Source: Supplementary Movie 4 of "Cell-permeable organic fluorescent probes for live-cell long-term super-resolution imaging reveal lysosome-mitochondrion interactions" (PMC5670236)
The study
The authors make cell-permeable organic dyes that label lysosomes, pair them with an existing dye used to label mitochondria, and film both organelles in living cultured human osteosarcoma (U2OS) cells by structured illumination microscopy (SIM).

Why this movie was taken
It is one of several dual-colour time-lapses of both organelles in U2OS cells, with no starvation or mitophagy-inducing treatment described for it. Green is Lysosome-565, a probe that binds cysteine cathepsins in lysosomes; magenta is Atto 647N, which labels mitochondria. The imaging medium contained the antifading agent Trolox. Single panel, both colours overlaid. One dual-colour SIM image every 6 s, 100 frames, with the printed clock running from 00:00 to 09:54 (min:s). Each single-colour SIM frame took 270 ms to acquire; resolution is about 90 nm. Scale bar 1 µm.

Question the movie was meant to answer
How do individual lysosomes and mitochondria move, change shape and sit relative to one another over several minutes, and does the motion of one relate to the position of the other?

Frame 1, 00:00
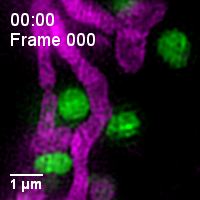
This U2OS cell keeps its lysosomes, the acidic compartments where cathepsins digest delivered cargo, packed among mitochondria that make ATP and continually divide and fuse. In mammalian cells, motors carry both organelles along microtubules, and tethers can hold them together at contacts that exchange lipids and ions and, in other work, mark sites of mitochondrial fission. The movie asks whether such neighbours move independently or constrain each other in an untreated cell.

At the start, the mitochondria are mostly long, continuous tubules about half a micrometre wide, so this part of the network is not fragmented. Lysosome-565 fills whole bodies roughly 1 µm across, as expected for a probe of lumenal cathepsins. One round lysosome sits in a gap between two mitochondria, and the thicker one bends around it. Another abuts the outside of that bend, a two-lobed one (perhaps two touching lysosomes) lies against mitochondria below, and one stands apart. The thinner mitochondrion narrows sharply beside the enclosed lysosome, which could be a fission site, a junction between two ends or a passing constriction. A faint body near the lower tubule carries both signals, possibly dye cross-labelling or overlap in depth, so it does not establish mitophagy. Proximity at 90 nm resolution cannot prove tethering; shared movement would strengthen the case.

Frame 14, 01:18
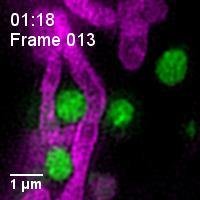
The system's neighbouring organelles are sliding past one another rather than moving as locked pairs. The enclosed lysosome holds its place between the two mitochondria, while the thicker mitochondrion straightens below it and a gap of up to about 0.2 µm opens to the outer lysosome from about 00:24. That contact was therefore brief, or only proximity. The enclosed lysosome may be held by crowding alone, since no tether is visible.

The thin mitochondrion's constriction fills in by about 00:36, so the narrowing has not led to visible fission, although two abutting ends could look the same. The two-lobed lysosome rocks: oval at 00:12, lying across again at 00:18, upright by 00:36 and rounder by 01:00. Its projected area stays nearly constant throughout, which favours one deformable body turning over two bodies merging.

The isolated lysosome does more than drift. It travels about 1.3 µm through open cytoplasm by 00:48, including about 0.6 µm in one 6 s interval, then reverses by about half that distance, as expected if opposing motors take turns. A much smaller lysosome-like body is faster still: it covers about 1.5 µm between 01:00 and 01:06, then turns back about 1 µm by 01:18, probably by motor transport.

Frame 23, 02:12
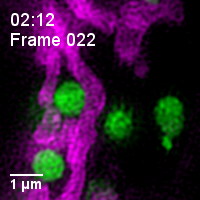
The isolated lysosome makes its longest straight run yet, then stops and meets a partner. Between about 01:24 and 01:48 it travels roughly 1.5 µm through mitochondrion-free cytoplasm, elongating along its path, then nearly halts; its comb-like edge at 01:24 is SIM motion artefact. A motor probably pulls it, since drift would rarely be this straight. A small lysosomal body, probably the mobile one seen earlier, closes in by about 0.8 µm in 6 s to lie just below it at 01:48 and touches by 01:54. It stays distinct at 02:12, so this is docking, with fusion or content exchange unproven.

Beside the enclosed lysosome, the thin mitochondrion narrows again from about 01:24, at nearly the same place as at the start, and its lower part becomes a rounded, hollow-looking body. This could be fission near a lysosome, or two mitochondria abutting end to end. The Lysosome-565 signal over the body is a blur that extends past its outline, more like an out-of-focus lysosome than cathepsins inside it.

A dimmer mitochondrion slides out alongside another one's blunt tip from about 01:42, and its bright end shows as a knob beyond the tip by 02:12. The lower lysosome rounds up and leaves the thicker mitochondrion, another loose contact.

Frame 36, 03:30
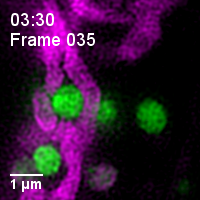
The lysosomes are touching and parting rather than committing to fusion. The small lysosome stays against the large one until about 02:24 and is clearly apart by 02:30. The large one then moves about 0.8 µm in 12 s to meet it again by 02:48, while the small one hardly moves. By 02:54 they have separated, and the small body travels on and dims, probably leaving focus. Such repeated contacts could permit "kiss-and-run" exchange, but no transfer is resolved; in HeLa cells most lysosome-lysosome tethers likewise end in release, not fusion (PMC9437119). The large lysosome later reverses by about 0.6 µm, as expected if opposing motors or different microtubules take over.

The outer lysosome returns to the thick mitochondrion and by 03:30 partly overlaps it, probably slipping above or below. The enclosed lysosome stays put throughout, so position between mitochondria still goes with low mobility.

The knob at the mitochondrial tip belongs to a separate, dimmer mitochondrion: at 02:18 that body lies clear beyond the tip, and from 02:24 it slides round to the side facing the thick mitochondrion. This favours a neighbour moving in another plane over budding or fission of the tip. The hollow body keeps its own mitochondrial rim and a narrow neck to the thin tubule, still without settling whether one mitochondrion divided or two abut.

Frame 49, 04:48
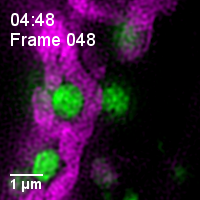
The isolated lysosome has made its fastest run so far and halted at a mitochondrial tip. It crosses about 1.2 µm of open cytoplasm between 03:30 and 03:36, where it is caught in transit just short of the tip, and a further 0.85 µm by 03:42, when a comb-like edge shows that it is still moving. An average near 0.17 µm/s in one direction fits motor transport along a microtubule. This is a lower limit, since pauses within each 6 s are not seen; in other mammalian cells both small and enlarged lysosomes average about 0.6 µm/s while actively transported (PMC3908945).

It then lingers there for over a minute, shuttling by several tenths of a micrometre. This arrest beside a mitochondrion could reflect tethering, crowding or motor detachment. The lysosome crosses from the tip's outer flank to its opposite side and back toward its end while overlapping it and blurring, so it probably slides above or below, not inside. The tip shows no fission.

The outer lysosome becomes sharper and rounder and shifts about 0.4 µm along the thick mitochondrion, probably returning to focus rather than growing. The enclosed lysosome remains nearly still. The dim mitochondrion that had lain beside the tip slides away from it, its bright end reaching the thick mitochondrion by 04:48, without demonstrable fusion.

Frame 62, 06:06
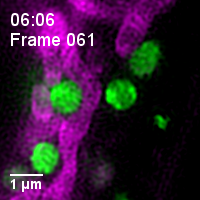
The two outer lysosomes stay loosely confined near mitochondria, leaving and returning instead of locking on. The outer lysosome detaches from the thick mitochondrion within 12 s, moving about 0.5 µm by 05:00, then comes halfway back and hovers across a narrow gap, while the mitochondrion keeps its course. Any tether there is weak or reversible.

The lysosome at the mitochondrial tip overlaps it until about 05:24, then emerges sharply by 05:42, almost meeting the outer lysosome. By 05:54 it has moved back about 0.4 µm against the tip. The lysosomes stay separate, and the intact tip supports passage above or below it. The return would suit an elastic tether, but opposing motors would do the same.

At 06:00 a small, ragged lysosomal body appears in open cytoplasm as a fainter one vanishes about 2 µm away, and by 06:06 it has moved about 0.7 µm back toward where the faint one had been. If they are the same, it ran out and reversed within 12 s, probably by motor transport, its shape distorted by motion during SIM. The enclosed lysosome and its hollow neighbour barely shift, and do so together, which crowding or slight sample drift could explain.

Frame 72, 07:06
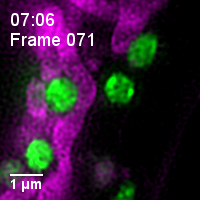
The outer lysosome is probably turning while staying put. Two bright cathepsin-rich patches on opposite sides of its rim shift clockwise between 06:18 and 07:06, one by roughly 65° and the other by about 40°, mostly in a jump around 06:36, while its centre moves only about 0.2 µm. Uneven pulling by motors or rolling against nearby structures could turn it, though rearranging contents would look similar, and SIM can sharpen such patches.

The small lysosomal body makes another fast move, about 1.5 µm within 12 s. It pauses with a slight reversal at 06:24, then appears to run about 1.4 µm more in 6 s: a ragged body of similar size shows beside the faint dual-signal body at 06:30. It is gone by 06:36, probably leaving focus, since no fusion is seen. These runs again suit motor transport.

The lysosome at the mitochondrial tip shuttles by up to about 0.5 µm beside it, repeatedly nearing the outer lysosome without merging. The enclosed and lower lysosomes, hollow body and thick mitochondrion all shift about 0.2 µm together. This favours sample drift or bulk cytoplasmic movement, so their shared motion is not evidence of tethering.

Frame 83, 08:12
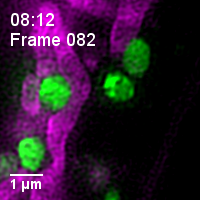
The two outer lysosomes draw together and settle side by side. The one at the mitochondrial tip moves about 0.2 µm toward the outer lysosome by 07:18, pulls away again at 07:24, then from 07:36 stays within about 0.2 µm of it, almost touching at 08:12. Their outlines stay distinct and neither takes on the other's brightness, so this is docking or crowding, with no evidence of fusion.

The outer lysosome's clockwise turn does not continue. The patch on its upper flank broadens, while the opposite one flickers from 07:18 and is mostly dim by 08:12. Tilting could still explain this, but redistribution of lumenal cathepsins now fits at least as well, so the rotation reading is weaker.

The enclosed and lower lysosomes, hollow body and thick mitochondrion again shift together by about 0.2 µm, yet the outer lysosome barely moves, widening its gap from that mitochondrion to about 0.4 µm. Simple sample drift would carry it too, so this favours local cytoplasmic or cytoskeletal movement, unless the lysosome moved against the drift. The group may be confined together, but tethers are not shown. No mitochondrion visibly divides or fuses.

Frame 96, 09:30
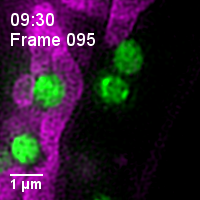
The tip lysosome makes a reversible excursion: its pairing with the outer lysosome is loose, and separation is followed by closer contact. Nearly touching until 08:30, it rounds up and pulls back along the mitochondrial tip by about 0.4 µm by 08:48, then springs back about 0.5 µm in the next 6 s. From 08:54 to 09:30 no gap between the two lysosomes is resolved. Opposing motors or an elastic link could do this. Neither lysosome mixes its signal with the other, so fusion is again unsupported.

The outer lysosome's faded patch is compact and bright again by 08:36, opposite the upper one, dims once at 08:54 and returns. Such brief losses suit rocking through the focal plane as well as rearranged cathepsin-rich contents.

The enclosed and lower lysosomes, thick mitochondrion, blunt-tipped mitochondrion and now the outer lysosome all shift by about 0.15 to 0.2 µm, but not in exactly the same direction. Drift or bulk movement may contribute, though a rigid shift of the sample would not explain the differences. The hollow body shortens and becomes rounder by 09:30, keeping a flat side against the enclosed lysosome; crowding, relaxation or a different optical section could do this. It shows no entry into a lysosome, so mitophagy remains unproven.

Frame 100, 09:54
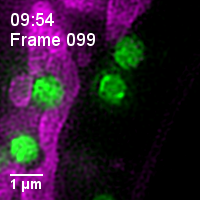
The system ends quietly, with its lysosomes loosely confined among intact mitochondria. The tip lysosome stays against the mitochondrial end, and a narrow gap from the outer lysosome reappears by 09:36 as it moves back by little more than 0.1 µm. Both keep their outlines and unequal brightness, so their long association still gives no sign of fusion.

In the outer lysosome, the upper cathepsin-rich patch dims and spreads into an arc along the rim by 09:42, while the opposite patch stays compact and slips a little further round. The two do not change as a rigid pair, favouring rearranged contents, though tilt and SIM edge enhancement remain possible.

The hollow body keeps its rounder outline and its flat side against the enclosed lysosome; crowding probably shapes it, without engulfment. The other organelles move less than 0.1 µm.

Across the movie, runs occurred mainly in open cytoplasm and the longest pauses beside mitochondria, although the isolated lysosome also paused for most of a minute in open cytoplasm before reaching the tip. Position may therefore influence lysosome motion, but reversible contacts and shared drift leave tethering unproven.

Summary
Lysosomes here probably switch between motor-driven runs and long pauses, while mitochondria form a slower, flexible scaffold around them. The isolated lysosome moved about 1.3 µm and partly back in the first minute, ran about 1.5 µm between 01:24 and 01:48 and docked with a small lysosomal body at 01:54. They parted, touched again at 02:48 and were separate by 02:54. The isolated lysosome then ran about 2 µm to a mitochondrial tip (03:30–03:42). It stayed there, passing above or below the tip and shuttling by up to 0.5 µm. From about 05:36 it repeatedly neared the outer lysosome, touching it from 08:54 to 09:30 without merging. Small lysosomal bodies covered about 1.5 µm, and perhaps 2 µm, within 6 s. The enclosed lysosome made no runs, but crept about 0.9 µm over the whole movie along with the thick mitochondrion and lower lysosome. The thin mitochondrion's constriction filled in by 00:36 but returned from 01:24, and the part below it kept its own outline to the end, so fission or two abutting ends remain open. No lysosome fusion or mitophagy was established.

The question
The movie answers this partly. It clearly shows the movements: runs in open cytoplasm (00:24–00:48, 01:24–01:48, 03:30–03:42), a pause at a mitochondrial tip (03:42–09:54), and reversible contacts of the outer lysosome with the thick mitochondrion (lost by 00:24, regained by 02:30, lost at 05:00). Position and motion are related. The lysosome between two mitochondria moved on average only 0.1–0.2 µm per minute. The isolated one averaged about 0.8 µm per minute in open cytoplasm and about 0.3 µm at the tip, mainly because it stopped running, not because its small jitter ceased at once. This fits the authors' description of lysosomes trapped or slowed by mitochondria. The link is not exclusive: the outer lysosome also became quieter after 06:30, while its gap from the thick mitochondrion widened to about 0.4 µm. The cause is unresolved, because crowding, tethers, loss of motors and, for shared movement, drift could all contribute. One small region with few lysosomes, seen in a single plane, cannot establish a general rule.

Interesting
The outer lysosome shows bright cathepsin-probe patches at its rim, which shift, flicker and return (06:18–09:54). This could mean uneven lumenal contents or a turning organelle. I am moderately sure the patches are real, but less sure of the cause, since SIM can sharpen edges. Three-dimensional imaging with a second lumenal dye and a membrane marker would separate these.

The thick mitochondrion's bend stays beside the enclosed lysosome for ten minutes while both shift. The lysosome may be shaping the mitochondrion mechanically, or a contact may hold them. The association is clear, the coupling is not. Fixed fiducials, contact-site reporters and disruption of Rab7-dependent tethering could test it.

The hollow body below the constriction is probably a mitochondrial end or fragment. The lysosomal signal over it is a blur wider than its outline, so an out-of-focus lysosome above or below it is more likely than digestion inside one; confidence is moderate. In HeLa cells most lysosome–mitochondrion–ER contacts do not lead to division (PMC8429648). Drp1 and matrix markers would show whether this one divided, and LC3 with correlative electron microscopy would test mitophagy.

